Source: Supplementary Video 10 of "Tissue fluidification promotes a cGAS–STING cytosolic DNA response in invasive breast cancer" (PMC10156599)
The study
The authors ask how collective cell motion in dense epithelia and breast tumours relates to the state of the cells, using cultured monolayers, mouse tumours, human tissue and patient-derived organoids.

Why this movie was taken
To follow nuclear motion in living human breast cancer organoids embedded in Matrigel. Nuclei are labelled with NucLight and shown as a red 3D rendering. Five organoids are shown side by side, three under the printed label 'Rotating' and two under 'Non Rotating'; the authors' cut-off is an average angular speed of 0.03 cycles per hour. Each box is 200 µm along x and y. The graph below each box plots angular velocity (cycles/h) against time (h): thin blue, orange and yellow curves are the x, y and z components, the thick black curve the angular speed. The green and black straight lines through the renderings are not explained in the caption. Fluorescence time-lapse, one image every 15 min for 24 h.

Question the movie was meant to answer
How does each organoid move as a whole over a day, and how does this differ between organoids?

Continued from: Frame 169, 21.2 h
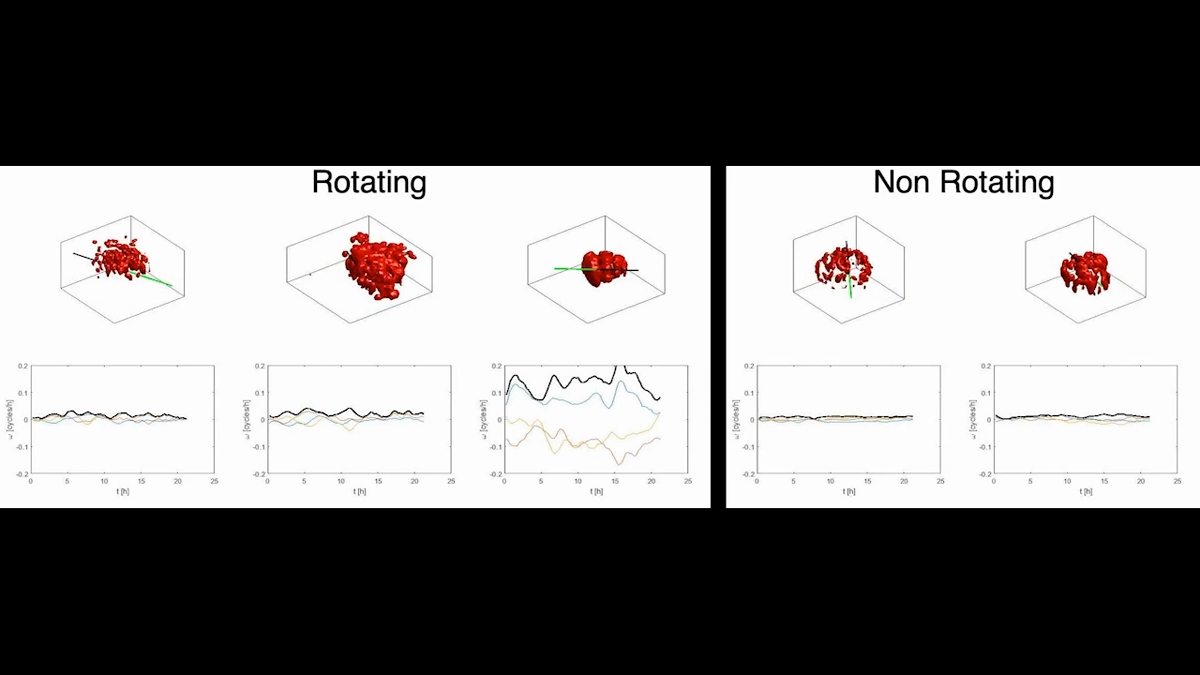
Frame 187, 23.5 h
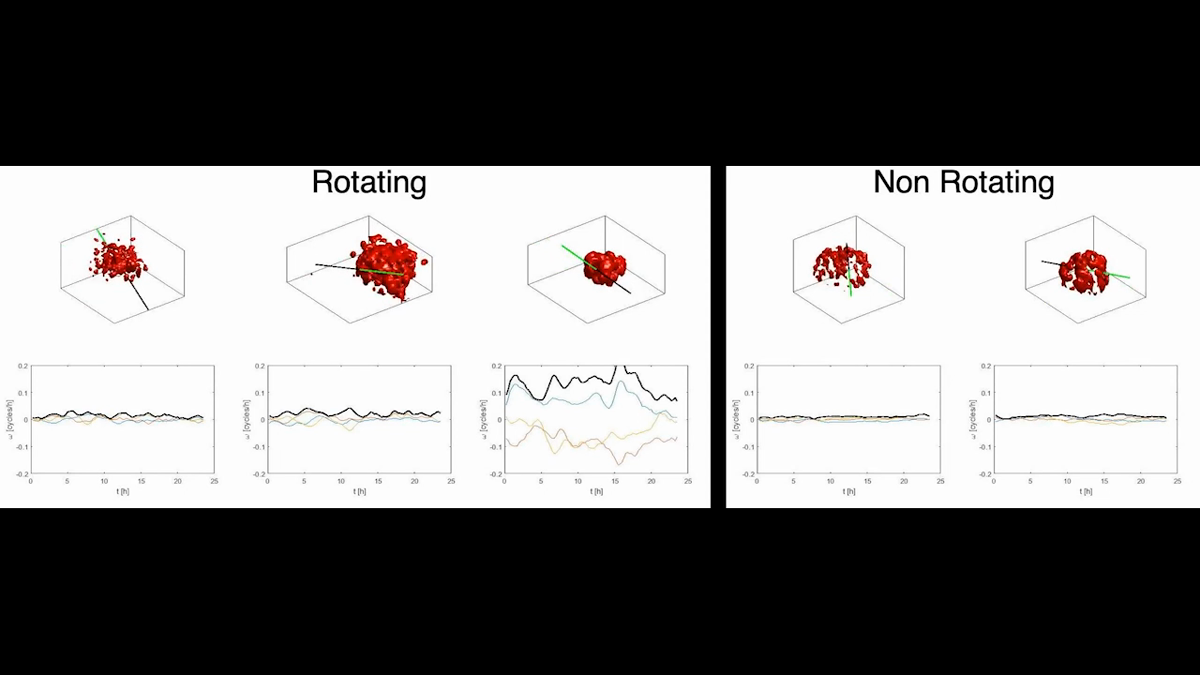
The middle organoid now moves bodily as well as turning: its nuclear mass shifts by about 20 µm in little over two hours, both edges moving the same way, while the other four hardly change place. Its cells could be pulling the cluster through the gel, though local gel drift would look the same. Its angular speed dips to about 0.015 and rises to nearly 0.03 cycles/h as its line swings into view, another brief gain in alignment.

The smallest organoid's cells keep reorienting their shared axis, but they do not regain their earlier drive. Angular speed lifts from about 0.08 to 0.09 cycles/h near 22 h, then slips to about 0.07, roughly a sixth of a turn, while its line tilts steadily away from horizontal. After 5 h, full speed returned within two hours of realignment. Here agreement on direction may still be incomplete, or traction may be weaker.

The first organoid restarts from near zero to about 0.015 and fades while its line flips, so its cells hold no lasting direction; scattered nuclear pieces now surround its core. Among the non-rotating pair, one edges up to about 0.02 on a fairly steady line and the other's line swings at about 0.01.

So far the first and middle organoids average about 0.015 and 0.023 cycles/h, both below the cut-off. Sustained coordination is visible only in the smallest.

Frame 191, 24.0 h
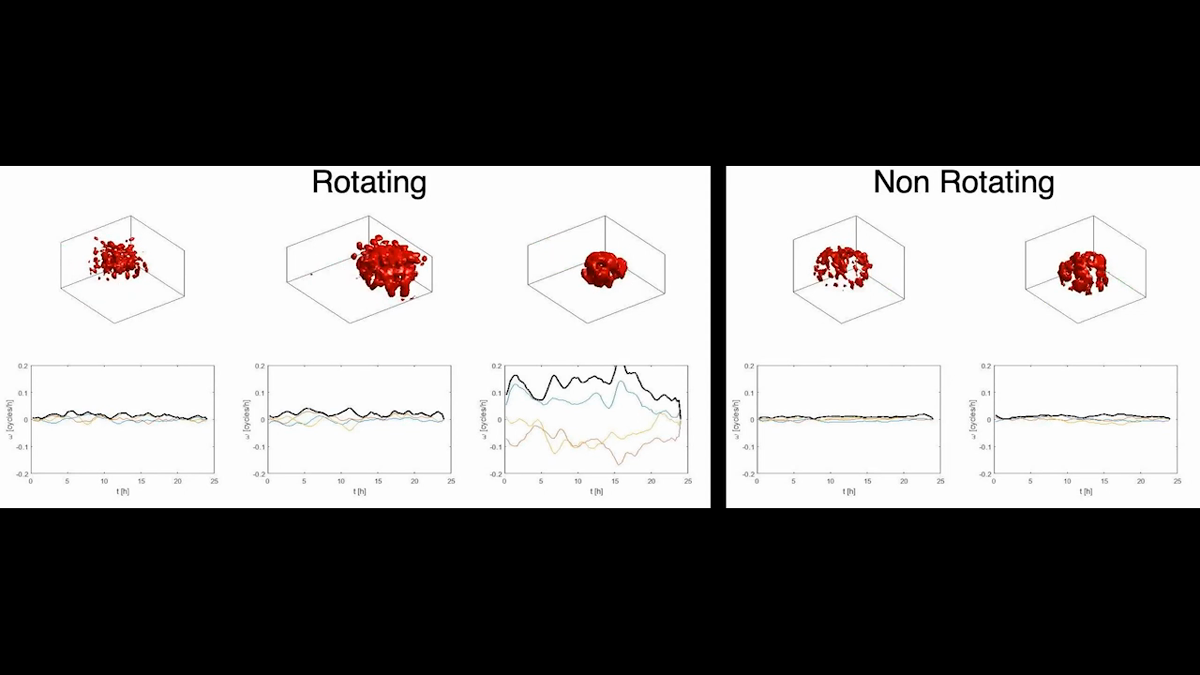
The smallest organoid's cells are probably still turning the cluster at the end of the day. Its angular speed stays near 0.07 cycles/h, then drops to zero at the last time point, but all five traces fall to zero together and every line disappears. Independent organoids would not stop in the same instant; most likely the final image has no later one from which to compute motion. Its nuclear pattern still changes, opening a small central dimple, as expected if it keeps rotating.

The middle organoid was easing from its latest rise, near 0.025 cycles/h, with its line tilting again; its lower nuclear edge divides into finger-like lobes, by local rearrangement or thresholding. The others barely change.

Over the day, the smallest organoid completes roughly three turns. The middle accumulates a little over half a turn and the first a little over a third, along wandering axes, and the non-rotating pair a quarter to a third. The first organoid therefore lies closer to the non-rotating pair than to the smallest. Sustained polarity alignment could explain this gradient, but nuclei alone cannot show whether junctions, traction, matrix or organoid size sets it.

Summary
Each organoid is a junction-linked cluster of cells in Matrigel. In other epithelial clusters, rotational collective migration is thought to depend on strong cell-cell adhesion (PMC12714399), with cells crawling on the matrix and the cluster turning when their polarities align; opposed pulls cancel. Here only nuclei are visible, so that mechanism is inferred.

The smallest organoid turned throughout, mostly at 0.07–0.16 cycles/h. It slowed and changed axis near 5 h, recovered by 6.6 h, then largely held its axis until a shift around 14–15 h. It surged beyond 0.2 cycles/h near 15–16 h, slowed from about 18 h and reoriented from about 20 h. The middle organoid rose in brief episodes to about 0.04 cycles/h near 5.5 and 11 h. Its nuclei became more scattered, and the whole mass shifted about 20 µm between 21.2 and 23.5 h. The first organoid only touched 0.03 near 5.5 h, and its nuclear shell broke into more separate pieces late in the day. The non-rotating pair stayed at or below about 0.02. Their nuclear signal faded together until about 7 h and then returned, fully in neither, which points to a rendering or focus effect rather than cell loss. All traces fall to zero together at 24 h, probably an analysis endpoint rather than a biological stop.

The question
The movie answers partly. The smallest organoid rotates persistently, about three turns in all, shown by its speed trace (0–24 h) and changing nuclear pattern. The middle and first organoids turn weakly and intermittently along wandering axes, accumulating a little over a half and a little over a third of a turn, and the non-rotating pair a quarter to a third; these are summed speeds, and the components change sign, so net turning is less. The final graphs show this gradient best. By my reading the day-long averages are about 0.13 cycles/h for the smallest, 0.023 for the middle, 0.015 for the first, and 0.011 and 0.013 for the non-rotating pair. Two of the three "rotating" organoids therefore plot below the stated 0.03 cut-off, and the first resembles the second non-rotating one. Five organoids, without junction, traction or matrix signals, cannot explain the difference.

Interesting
1. The fast organoid slows as its axis changes near 5 and 21 h, but hardly around 14–15 h. Shared polarity might be lost and rebuilt in the first cases and steered continuously in the third. Confidence: moderate for the pattern, low for the cause. Test: track single nuclei with live actin or polarity reporters, measuring alignment through each change.

2. The smallest organoid is fastest. Fewer cells may agree on a direction more easily; in a model of confined epithelial sheets, larger tissues take longer to reach coherent rotation (PMC4686989). Size may instead accompany a different cell state. Confidence: low, one example. Test: measure speed against cell number in many organoids from the same patient, then perturb E-cadherin or integrins.

3. The middle organoid's nuclei scatter between 13.6 and 24.0 h, and its mass shifts at roughly 8 µm/h after 21.2 h. Some chick intestinal organoids migrate through Matrigel at 10–20 µm/h (PMC6514079), so this could be collective migration, loosening or early invasion; gel drift, cell death or thresholding could mimic parts of it. Confidence: good for the shift, low for invasion. Test: add matrix beads, membrane and death markers, and a fixed threshold.

